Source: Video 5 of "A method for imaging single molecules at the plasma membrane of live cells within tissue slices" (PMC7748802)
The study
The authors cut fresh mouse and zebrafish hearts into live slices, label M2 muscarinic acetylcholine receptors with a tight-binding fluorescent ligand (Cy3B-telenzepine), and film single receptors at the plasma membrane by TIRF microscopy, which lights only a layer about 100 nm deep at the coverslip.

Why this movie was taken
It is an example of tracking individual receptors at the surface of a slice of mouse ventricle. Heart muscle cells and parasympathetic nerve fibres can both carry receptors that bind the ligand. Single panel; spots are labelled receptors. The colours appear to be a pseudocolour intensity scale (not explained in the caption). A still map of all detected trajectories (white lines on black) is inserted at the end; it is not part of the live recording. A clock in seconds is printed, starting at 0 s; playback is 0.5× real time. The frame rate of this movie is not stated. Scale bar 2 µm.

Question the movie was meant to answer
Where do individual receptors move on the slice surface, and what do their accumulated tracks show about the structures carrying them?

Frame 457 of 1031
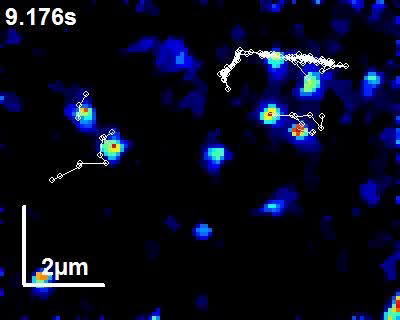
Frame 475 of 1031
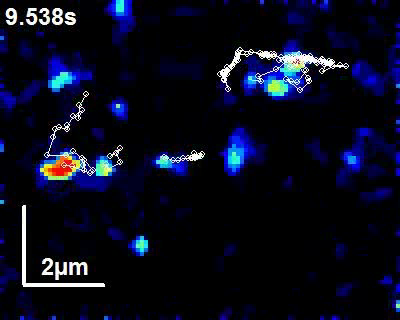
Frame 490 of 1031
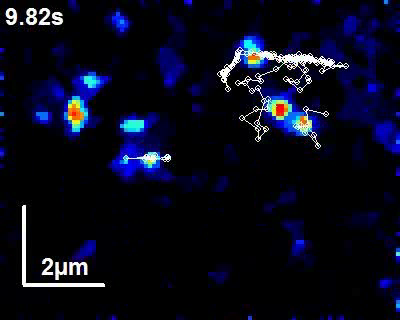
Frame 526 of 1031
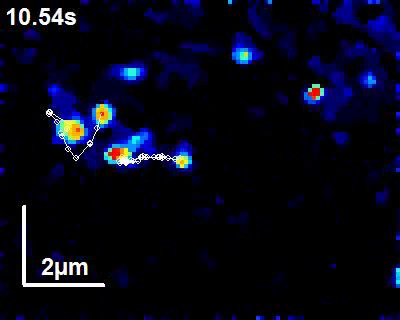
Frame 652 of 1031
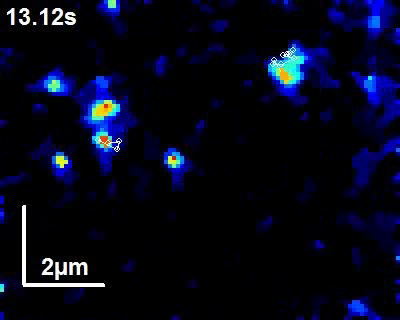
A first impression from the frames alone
The small patch may refill faster than the thin line could supply it, which suggests a hidden membrane reservoir. My notes record this patch going dark for about 0.2 s (11.79-11.95 s). A receptor is back by 11.99 s and several are present at 13.12 s (frame 652). During that period only one receptor is clearly tracked on the connecting line. Treat the line as a tube about 0.15 µm thick and 2 µm long feeding a patch of about 5 µm², with D near 0.6 µm²/s. Relaxation through it should then take tens of seconds (crude estimate from my own measurements). Most receptors would therefore arrive some other way, perhaps from the side and upper membrane of the same bulb or cell, which lies above the lit layer. That would make the patch the lit underside of a larger three-dimensional body and would help explain why bright spots fall only by about half in 20 s. Blinking is the main alternative.

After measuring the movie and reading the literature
Receptor patch probably refills over its rim
A small patch of heart-slice membrane empties and refills with receptors faster than its thin connecting line could supply, probably because receptors slide over its rim from unlit membrane above, as the authors already describe for these cells.

The small patch does go dark and refill as the first reader said. Refilling over the rim from unlit membrane is the best explanation, but it is inferred, not imaged, and it is not new. No deeper-field view, patch bleaching or fixed-tissue blinking measurement is available.

What is seen. No receptor was detected in six consecutive sampled frames (587-597, about 0.24 s), and two were present at frame 599. The gap is not exceptional: the patch holds 1.6 visible receptors on average and is empty in 14% of frames, near chance. The line supplies little: two long runs towards the patch and four linked entries in 20 s, against 68 tracks of at least three points beginning in the patch area analysed.

Where tracks begin. The chance that a detection starts a track is about 0.4 just outside the edge and 0.1 in the centre, and this excess holds at five of five thresholds. Spots dim towards the edge, and the ten tracks long enough to test that started there brightened over their first points. The authors' simulated cube, where molecules can pass over the sides, shows the same profile, as does my open sphere. Closed discs, even with a dimmed rim and blinking, show little rim excess at the threshold used. The larger patch and six of six zebrafish footprints measured have the same direction.

What counts against it. Among 61 bright tracks, 19 started and 16 ended centrally at full brightness, and only 23 started at the rim, not much above the 31% of points lying there. The central start rate is about twice that of the cube or sphere. Blinking or track breaks must add events. The turnover time does not separate the two ideas, because slow blinking in a closed disc gives a similar early decay. A high threshold alone creates a rim excess in a dim-rimmed closed disc. I therefore put rim exchange as the main route at about 75%, and blinking as the main cause at about 15%.

What is known. The source paper says unlit membrane refills the lit membrane in isolated cells, says slices equilibrate faster, and draws the unlit receptors. The group's 2013 paper, the nearest, says receptors in slices move fast into and out of the evanescent field because the footprint is small. What remains is a rim map and a supply comparison for one patch. Whether the patch is a nerve bulb, suggested by two runs along the line, is untested.

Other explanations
(1) Blinking as the main cause, about 15%: can match the timescale (1 s on/off) and would explain the 19 of 61 central bright starts, but predicts no excess of starts at the rim at low threshold; 5 of 5 blinking closed discs had roughly even start rates inside the edge. The 2013 paper reports that about 40% of M2 spots show more complex behaviour alternating between two intensity levels. One line receptor was followed 1.2 s with gaps bridged, which does not measure blinking. (2) Line as the main supply, about 3%: 4 linked entries in 20 s. (3) Threshold flicker of dim rim spots mimicking exchange, about 5%: present at threshold 2.0 in the closed dim-rim model, absent at 0.7. (4) Focus or tissue movement, about 1%: other spots in the field stay bright during the gap. (5) Free ligand landing, about 1%: should not favour the rim.

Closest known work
PMC3605596 (opened at matching passages) is nearest: same ligand, TIRF and heart slices; a table note says the footprint is very small and molecules 'move fast into and out of the evanescent field'. PMC7748802 (source, opened): states and draws refilling from unlit membrane. What is left as new is only a rim map and a line-supply comparison for one patch. PMC3365919 (abstract only): theory of slow exchange through a narrow neck.

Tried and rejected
Using the turnover time as evidence against blinking was dropped: 1 s blinking in a closed disc reproduces the early decay. Spots at the upper edge in frames 591-597 lie near a second faint thread, so that sector and the line mouth were excluded. The ramp test on tracks wholly inside the patch was uninformative. First-pass line tracking broke into fragments and was redone with gap closing. The 40 ms D estimate (1.24 µm²/s) is inflated by linking and unused. The immobile spot was too fragmented for a blinking control. At threshold 2.0 the real end rates lose a clean rim trend (0.58, 0.17, 0.30, 0.33, 0.18). Video 4 is heavily compressed, so only the direction is used; 3 of its 6 cells also keep central start rates near 0.2 or rise again centrally. Video 2 was viewed, not tracked: the isolated cell thins out in its middle while the slice stays populated.

